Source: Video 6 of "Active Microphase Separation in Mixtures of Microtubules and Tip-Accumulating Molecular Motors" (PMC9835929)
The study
The authors mix purified proteins, with no cells present: full-length human kinesin-4 (Kif4A-GFP, made in Sf9 cells) and stabilised (GMPcPP) microtubules from bovine brain tubulin, with ATP and an ATP regeneration system. Kinesin-4 walks to microtubule plus ends and accumulates there. They vary the concentrations and record how the material organises itself.

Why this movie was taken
It appears to belong to the experiments at the highest tubulin concentration of the series without the bundling polymer PEG, probably 40 µM tubulin and 200 nM kinesin-4; the file's caption does not state the conditions. Kinesin-4 is shown in blue and microtubules (Alexa 647) in dark grey to black, on a light background. It is a single wide view, with what are probably the chamber side walls at the left and right edges; standard chambers are 1.5 mm wide and about 0.1 mm deep. The printed clock runs from 0 to 359 min. Scale bar 200 µm.

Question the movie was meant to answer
How are the motors and microtubules arranged in space over about six hours, and does that arrangement change over time?

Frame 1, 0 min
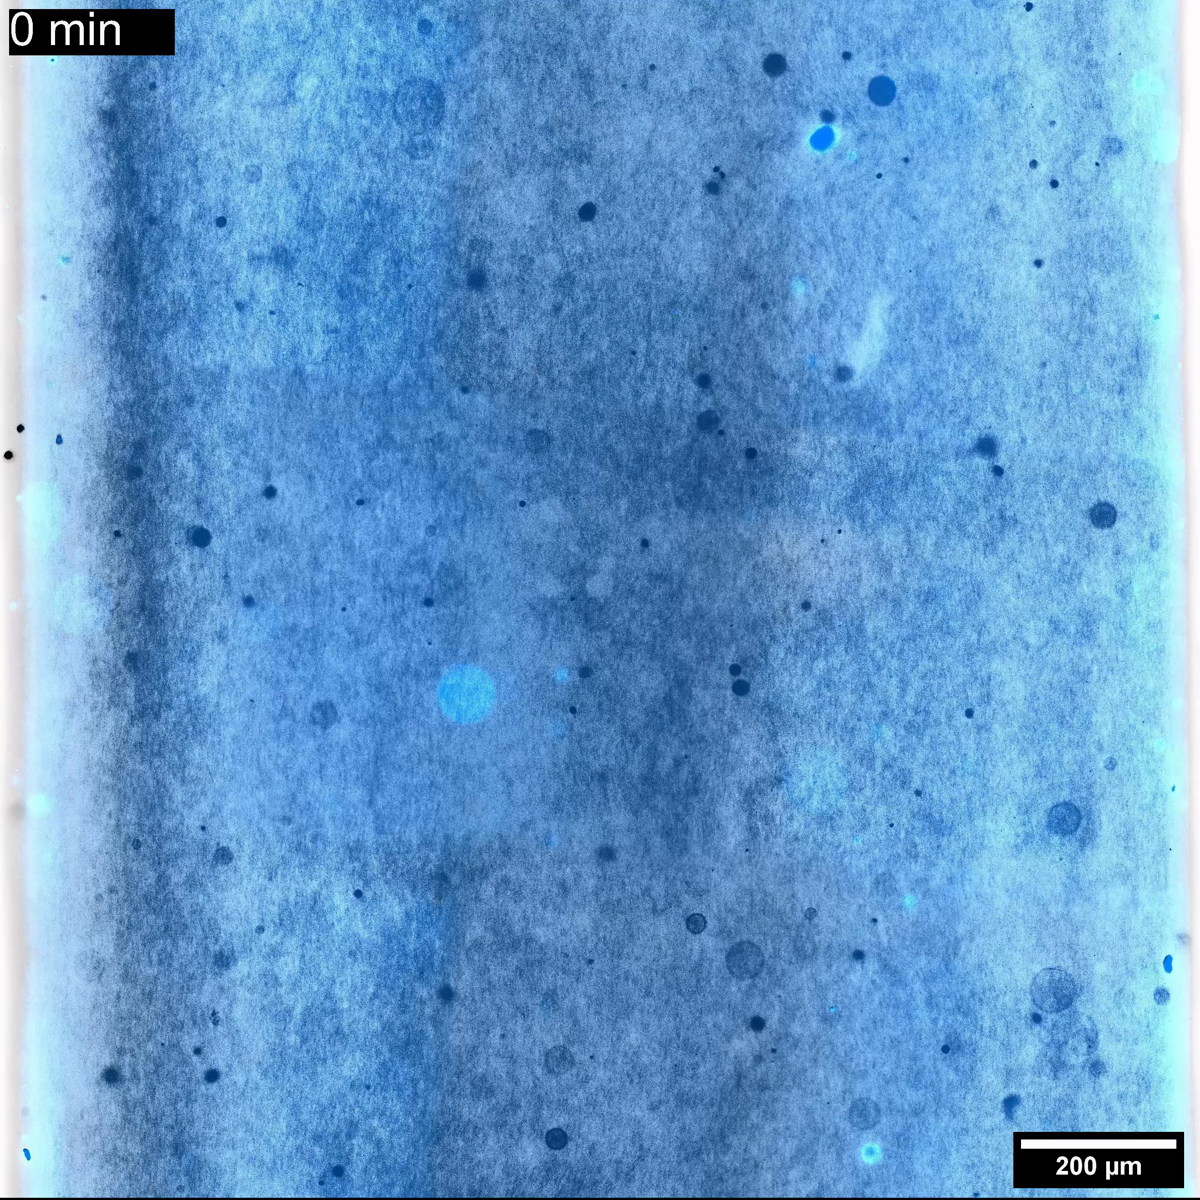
Two purified proteins and ATP make up this system. Kif4A-GFP, a dimeric kinesin, steps along microtubules toward their plus ends and lingers there, so each filament can acquire a motor-rich tip. Tips that carry motors can capture and pull on neighbouring filaments, drawing plus ends together; in sparser mixtures, this sorting is known to produce asters, with motors at the core and microtubules radiating outward. GMPcPP lattices barely grow or shrink, so any rearrangement should come mainly from motor-driven transport and sliding rather than filament turnover. The experiment asks what pattern emerges when filaments are so crowded that each one constantly meets neighbours, and whether it lasts while ATP is regenerated.

At the start, the motors and microtubules are still intermixed throughout the chamber, with no large-scale separation into motor-rich cores or sheets and microtubule-rich zones. The microtubules form a fine, dense mesh with faint streaks along the channel, probably because loading flow aligned the filaments. The broad rectangular patches probably reflect image tiling and uneven illumination, so they are not evidence of protein domains. Individual filaments and their tips are unresolved here, so motors may already have reached plus ends. The scattered round bodies are unidentified and cannot be called asters.

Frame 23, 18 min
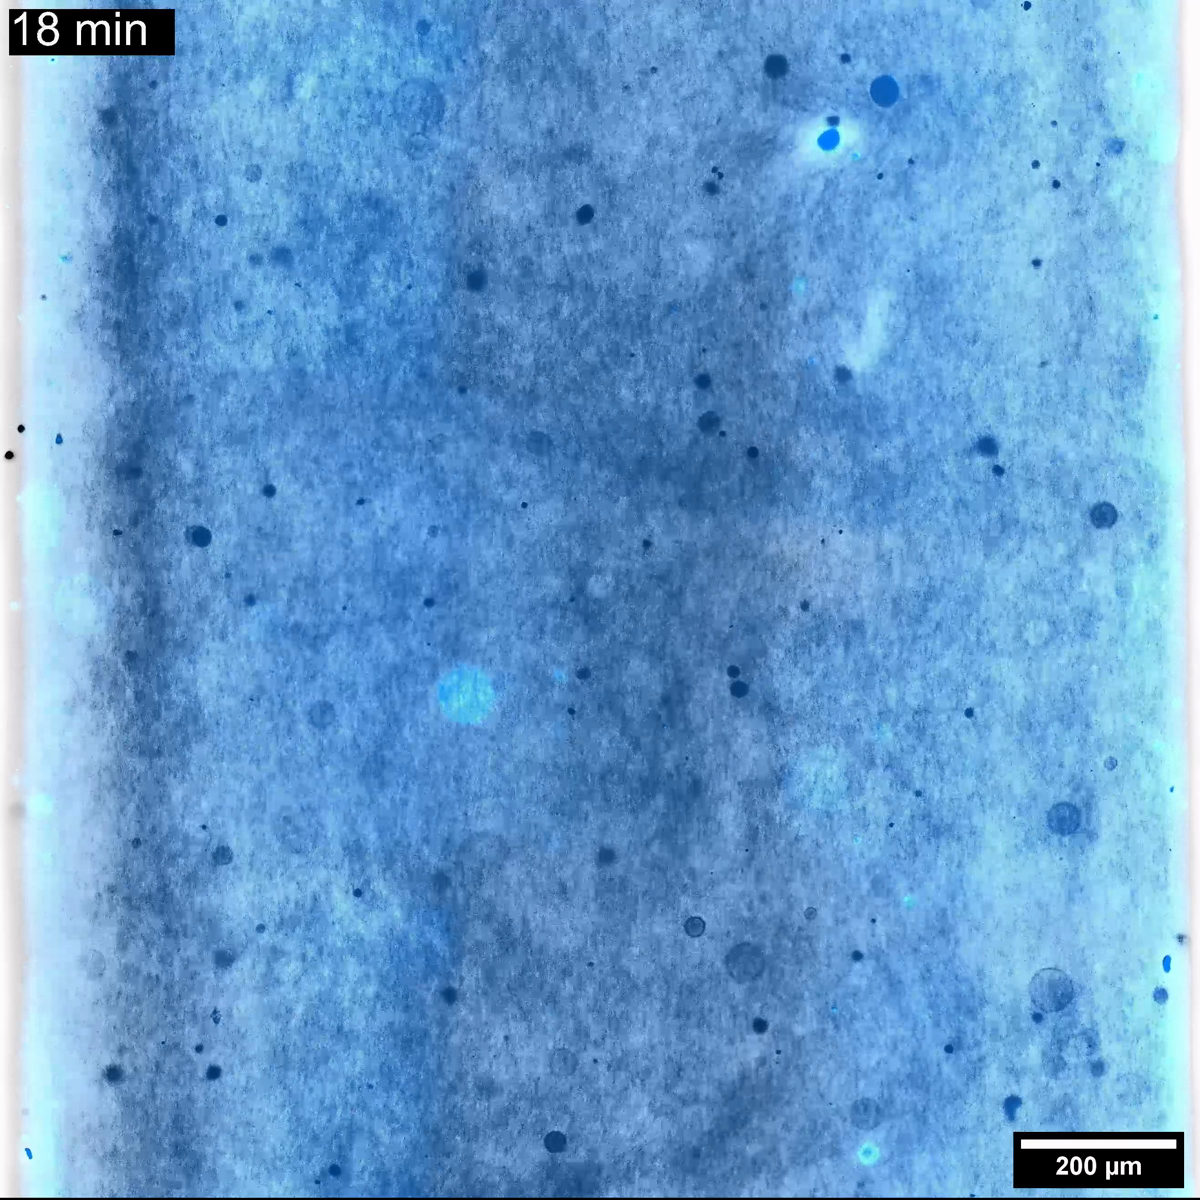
The motors and microtubules stay intermixed for these 18 minutes, with no network-wide contraction and no asters or motor-rich sheets. In single-filament assays kinesin-4 crosses a microtubule a few micrometres long within seconds to minutes, so it has probably had time to reach many plus ends. The slow step is more likely moving crowded, mutually entangled filaments. In support, most round bodies embedded in the mesh shift only a few micrometres, and not toward any common centre. The faint alignment along the channel persists. The mesh looks softer than at the start, but its finest grain drops within the first few minutes and then holds level, as image compression would produce, so it is not evidence of bundling.

The one clear local change is around a compact motor-rich body near the upper right, where the pale surrounding zone gradually widens as the body shifts about 10 µm. The nearby network may be retracting, or its filaments being pulled inward, leaving a protein-poor gap. Because this body was there from the start, it may be a pre-existing motor aggregate rather than a newly assembled aster.

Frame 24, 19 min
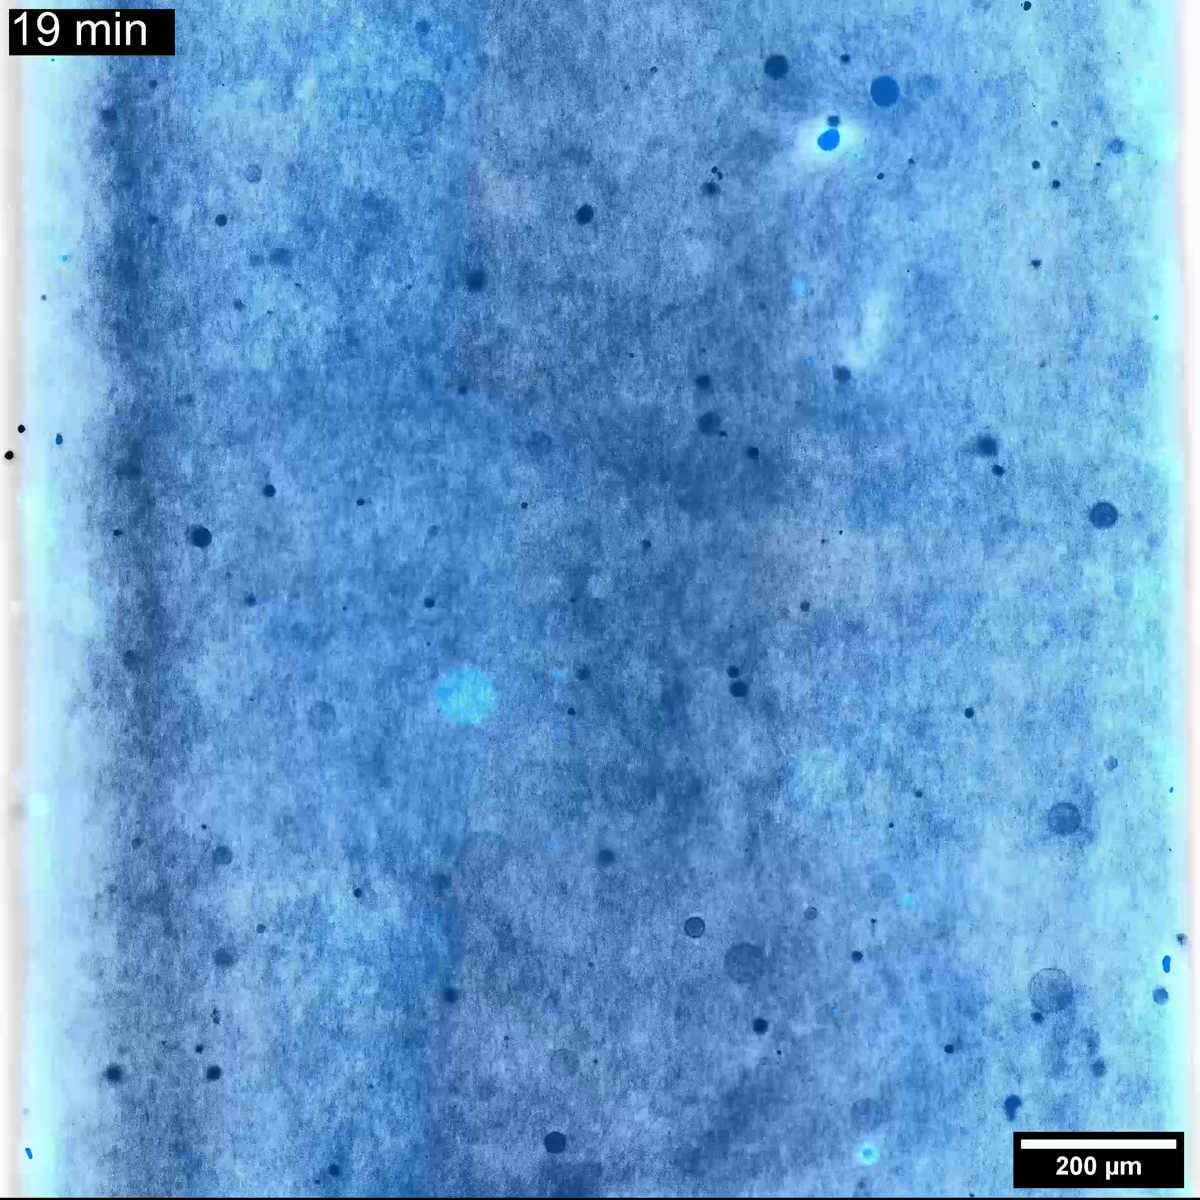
The motor-microtubule network does not visibly reorganise during this minute: kinesin-4 and microtubules remain intermixed, and the faint alignment along the channel persists. Bodies embedded in the mesh keep their positions and spacing to within about a micrometre, so there is no detectable bulk flow or contraction. The gap around the compact motor-rich body also holds its size, so any retraction there is too slow to register in a minute.

A free kinesin-4 could walk tens of micrometres in this time, so stillness at this scale does not mean the motors are idle. They may be stepping, or waiting at plus ends, while opposing pulls and entanglement largely cancel out, although unresolved local sliding would look the same. The mesh grain and broad shading jump between these neighbouring frames while the bodies stay put, so that jump comes from image compression and says nothing about bundling.

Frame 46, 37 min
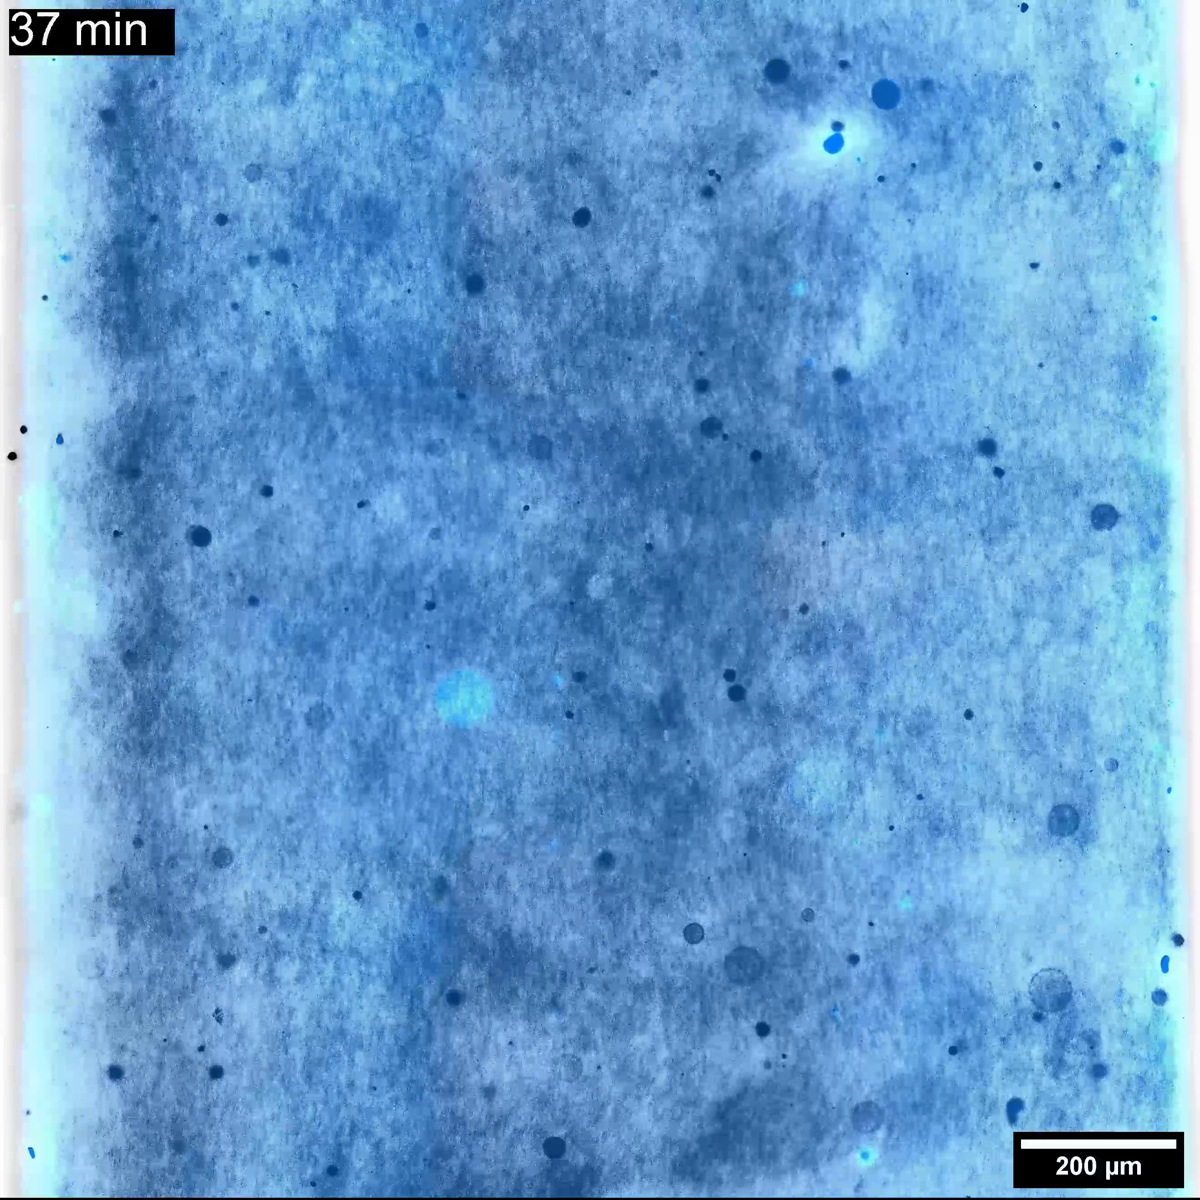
The motor-microtubule network remains mixed and connected through these 18 minutes, but it is starting to bend. Bodies embedded near mid-channel creep about 3-8 µm the same way along the channel, while those near the left side hardly move. They also move sideways by a few micrometres, one way in some stretches of the channel and the opposite way in the next, repeating every few hundred micrometres. Simple flow or contraction toward one centre would not produce this alternation. In aligned microtubule gels driven by other kinesins, periodic deformations grow at right angles to the alignment when motors extend the bundles [PMC9617906]; a similar bending instability is probable here, though compression along the channel could also bend the filaments. Streaks along the channel gain a little contrast at the 4-10 µm scale, perhaps because motors are gathering filaments into aligned bundles.

The clearest remodelling is still local: the protein-poor zone around the compact motor-rich body has widened by tens of micrometres, with a diffuse edge. The body and its small companion move together by about 8 µm, farther than nearby bodies. Continued growth supports active filament capture or network retraction there, but the frames do not show which. The lack of similar gaps elsewhere suggests that this site is unusual.

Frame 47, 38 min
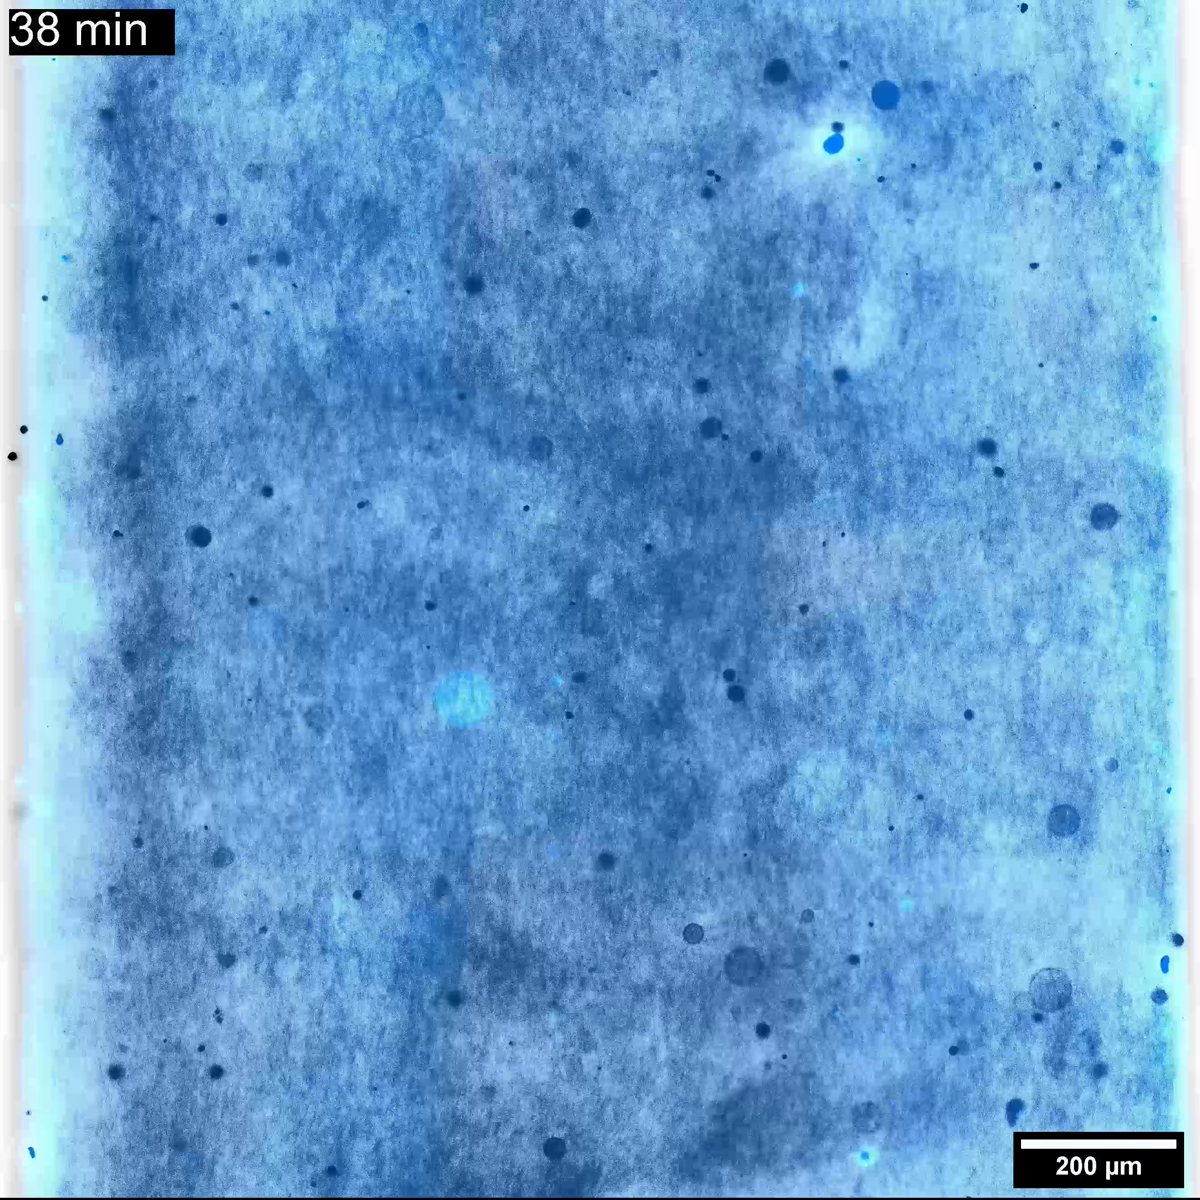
The motor-microtubule network does not measurably rearrange in this minute. Kinesin-4 and microtubules stay intermixed, and embedded bodies keep their spacing to within a micrometre or two, with no new asters, sheets or gaps. This is compatible with the slow bending and creep seen earlier: 3-8 µm over 18 minutes is at most about half a micrometre per minute, too little to detect here. It also rules out a sudden slip or rapid collapse across the network. Walking kinesin-4 would typically cover far more distance in a minute, so the network moves much more slowly than its motors can step, probably because opposing pulls and entanglement resist net filament movement.

The protein-poor zone around the compact motor-rich body also stays about the same size, so its widening is gradual on this timescale. The finest grain changes abruptly, as compression would make it, but the streaks keep the contrast and alignment gained by 37 min, so the slight coarsening was not a one-frame fluctuation.

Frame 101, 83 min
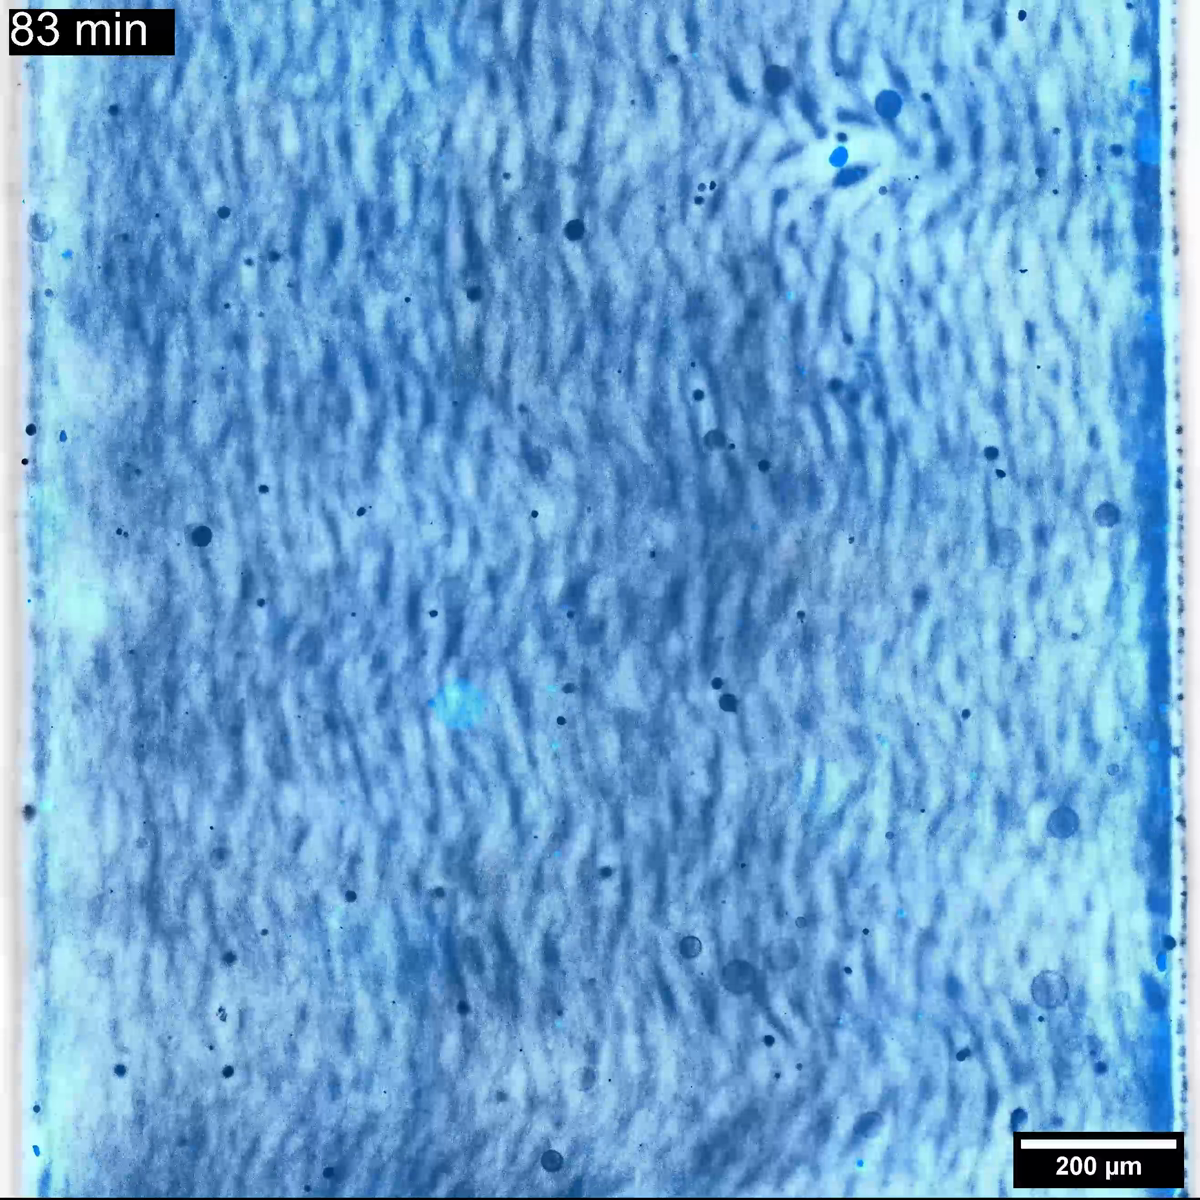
The uniform network gives way to a chamber-wide pattern, so the motors' stresses are now overcoming the jam inferred earlier. Two changes overlap. On the scale of the chamber, the aligned network bends into waves: embedded bodies have been carried up to about 15-20 µm sideways, in alternating directions along the channel, and the streaks tilt about 10° one way and then the other, repeating roughly every 350-500 µm. This continues the sideways movement seen by 37 min and fits a bending instability driven by motors extending or compressing the aligned filaments. On a finer scale, protein gathers into dense streaks tens of micrometres apart with sparser zones between. These streaks are faint at about 60 min, clear by 75 and strong at 83, and they appear almost everywhere at once, so filaments are condensing locally rather than collapsing toward one centre. Motors and microtubules thicken together in the streaks, with no clear separation yet.

The right margin changes first: a motor-rich band intensifies from about 60 min, and the network then pulls inward, opening a narrow gap at the wall. Plus ends probably gather at this free surface, though filament polarity is unresolved. Around the compact motor-rich body, the network breaks into curved, dense fragments, so that gap was an early defect rather than the only unstable site.

